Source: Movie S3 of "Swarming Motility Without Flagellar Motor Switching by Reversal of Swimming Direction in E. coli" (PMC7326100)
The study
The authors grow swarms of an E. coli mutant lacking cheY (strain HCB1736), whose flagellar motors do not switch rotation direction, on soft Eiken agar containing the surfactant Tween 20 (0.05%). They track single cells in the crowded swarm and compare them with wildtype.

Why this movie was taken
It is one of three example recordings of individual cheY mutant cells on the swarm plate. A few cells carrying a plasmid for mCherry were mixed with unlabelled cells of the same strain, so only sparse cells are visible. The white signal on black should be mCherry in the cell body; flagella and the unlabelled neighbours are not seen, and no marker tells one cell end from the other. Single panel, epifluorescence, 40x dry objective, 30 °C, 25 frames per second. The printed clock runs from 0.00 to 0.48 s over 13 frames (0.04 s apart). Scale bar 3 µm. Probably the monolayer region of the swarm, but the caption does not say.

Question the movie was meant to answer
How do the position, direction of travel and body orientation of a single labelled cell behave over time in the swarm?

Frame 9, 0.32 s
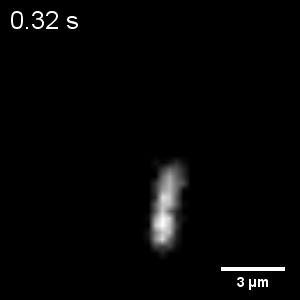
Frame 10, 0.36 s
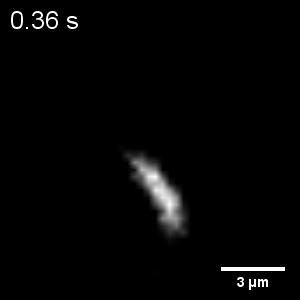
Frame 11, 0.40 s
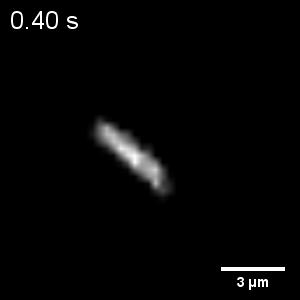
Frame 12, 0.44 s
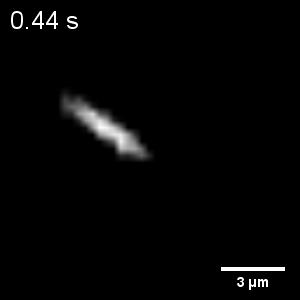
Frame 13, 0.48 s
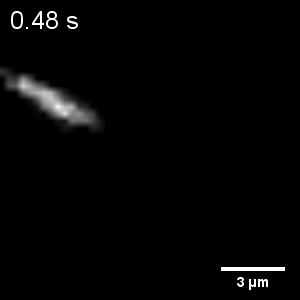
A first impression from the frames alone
Apparent lasting reversal of travel relative to the body, without CheY and without an end-over-end turn. Seen: until 0.32 s the same end leads. Between 0.32 and 0.36 s the axis changes by about 40° and the centre shifts toward the former rear. The cell then runs nearly lengthwise that way for three more steps, about 7 µm in 0.12 s. Known: without CheY the motors should keep turning counterclockwise, so the wildtype switching signal should be absent. Inference: the bundle may have splayed and regathered at the other end, with contact or flow as trigger. Alternatively neighbours carried the cell backward with its own bundle unchanged. The poles are unmarked; matching them the other way needs about 140° in 0.04 s, against the sense of the preceding turn (or over 200° with it).

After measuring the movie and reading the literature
Swarming bacterium backs out without motor-switching protein CheY
One crowded E. coli cell lacking the protein that switches its motors swings its body around and travels off with its former rear end in front, which is the behaviour this movie was published to show.

What cannot be tested comes first. The movie shows one cell body for 13 frames, with no filaments, neighbours or pole mark, so the cause of its reversal is inferred.

The observation itself holds, in 1 of 1 cell. I tracked the centre and long axis, matching poles by the smallest rotation. Up to 0.32 s the cell advances toward one end (+1.18, +1.25, +0.76, +0.60 µm per frame along the body). From then on it moves toward the other (-0.77, -2.21, -1.68, -2.89 µm), nearly lengthwise. The threshold does not matter and no frame is duplicated. The opposite matching would need a 141° flip in 0.04 s; it is unlikely but not excluded. The reader underplays the rotation: the body turns about 122° between 0.20 and 0.48 s, and the direction of travel changes only about 73°.

The movie was published to show this. Figure 1C matches it panel by panel, with the old head marked and trailing at the end. The caption of Movie S3 calls it a reversal with significant rotation, and the title announces reversal without motor switching. The reader's idea that the bundle splays and regathers at the other end is the authors' mechanism, imaged with labelled filaments and visible by eye in 2 of 2 flagella movies opened.

The leading end also changes in 3 of 3 other body movies opened, S1, S2 and S6. All were selected as reversals, and no wildtype or non-reversing movie is available. In S6 the tracking gives 16 of 16 forward steps before the event and 20 of 20 backward steps after it, so it does not invent reversals.

Several measurements fit the authors' scheme poorly. They describe a stopped cell turning about a pinned head, in about half a second. Here every step from 0.16 s on is at least 0.66 µm, the old head moves, and the least-moving body point slides. The tracked sister cells do show slow steps. Exit steps of 42-72 µm/s exceed the plotted track averages, though S1 has similar single steps. The counterclockwise turn agrees with Figure 6, but S6 turns clockwise in the image, so handedness counts for little. A push from neighbours is a live rival; reversals rise with density, which suits both ideas. I put bundle relocation at about 70%. The finding is real, already published, and adds only measurements.

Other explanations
(1) Neighbours or flow carried the cell backward with its bundle unchanged. For: neighbours invisible, no stop, no pinned head, fast exit; Fig 4B's rise of reversals with density fits a contact trigger but also a push. Against: lengthwise motion after the turn; reversal also occurs in a thinner layer at about 5 cells per 100 µm² (1 tracked cell, S6). Untestable here. About 23% as main cause; a partial push is plausible. (2) Same pole leads after a 141° flip in 0.04 s. Against: larger end movements and opposite to the steady turn; not excluded without a pole marker. About 4%. (3) Artefact (splice, swapped cell, threshold). Against: checks. About 2%. (4) Residual clockwise motor rotation without CheY: untestable here; the paper reports filaments always in the normal form. About 1%.

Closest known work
PMC7326100 (opened; the source): same cell, event, strain and proposed mechanism. Nothing is left as new except our frame-by-frame numbers. PMC6153309 (opened, searched passages only): motors of swarming E. coli, about one in three swarmer cells not reversing rotation; concerns motor bias, passages read do not describe body reversal. Turner et al. 2010 (wildtype reversals with motor switching) and Cisneros et al. 2006 are known here only as cited in the source; not found by search. PMC7298715 (search summary only): tumble suppression in swarmers, different.

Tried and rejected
Four thresholds (same sign change), opposite pole matching, duplicate-frame test. Intensity skew as a pole marker: small and of changing sign, no use. Search for a pivot: none fixed at the old head; the least-moving point slides from 1.26 to 0.14 µm toward it over frames 6-10. A fixed threshold failed on S2 because of its background and was replaced by smoothing and Otsu. Handedness as evidence: dropped to weak because S6 turns the other way.

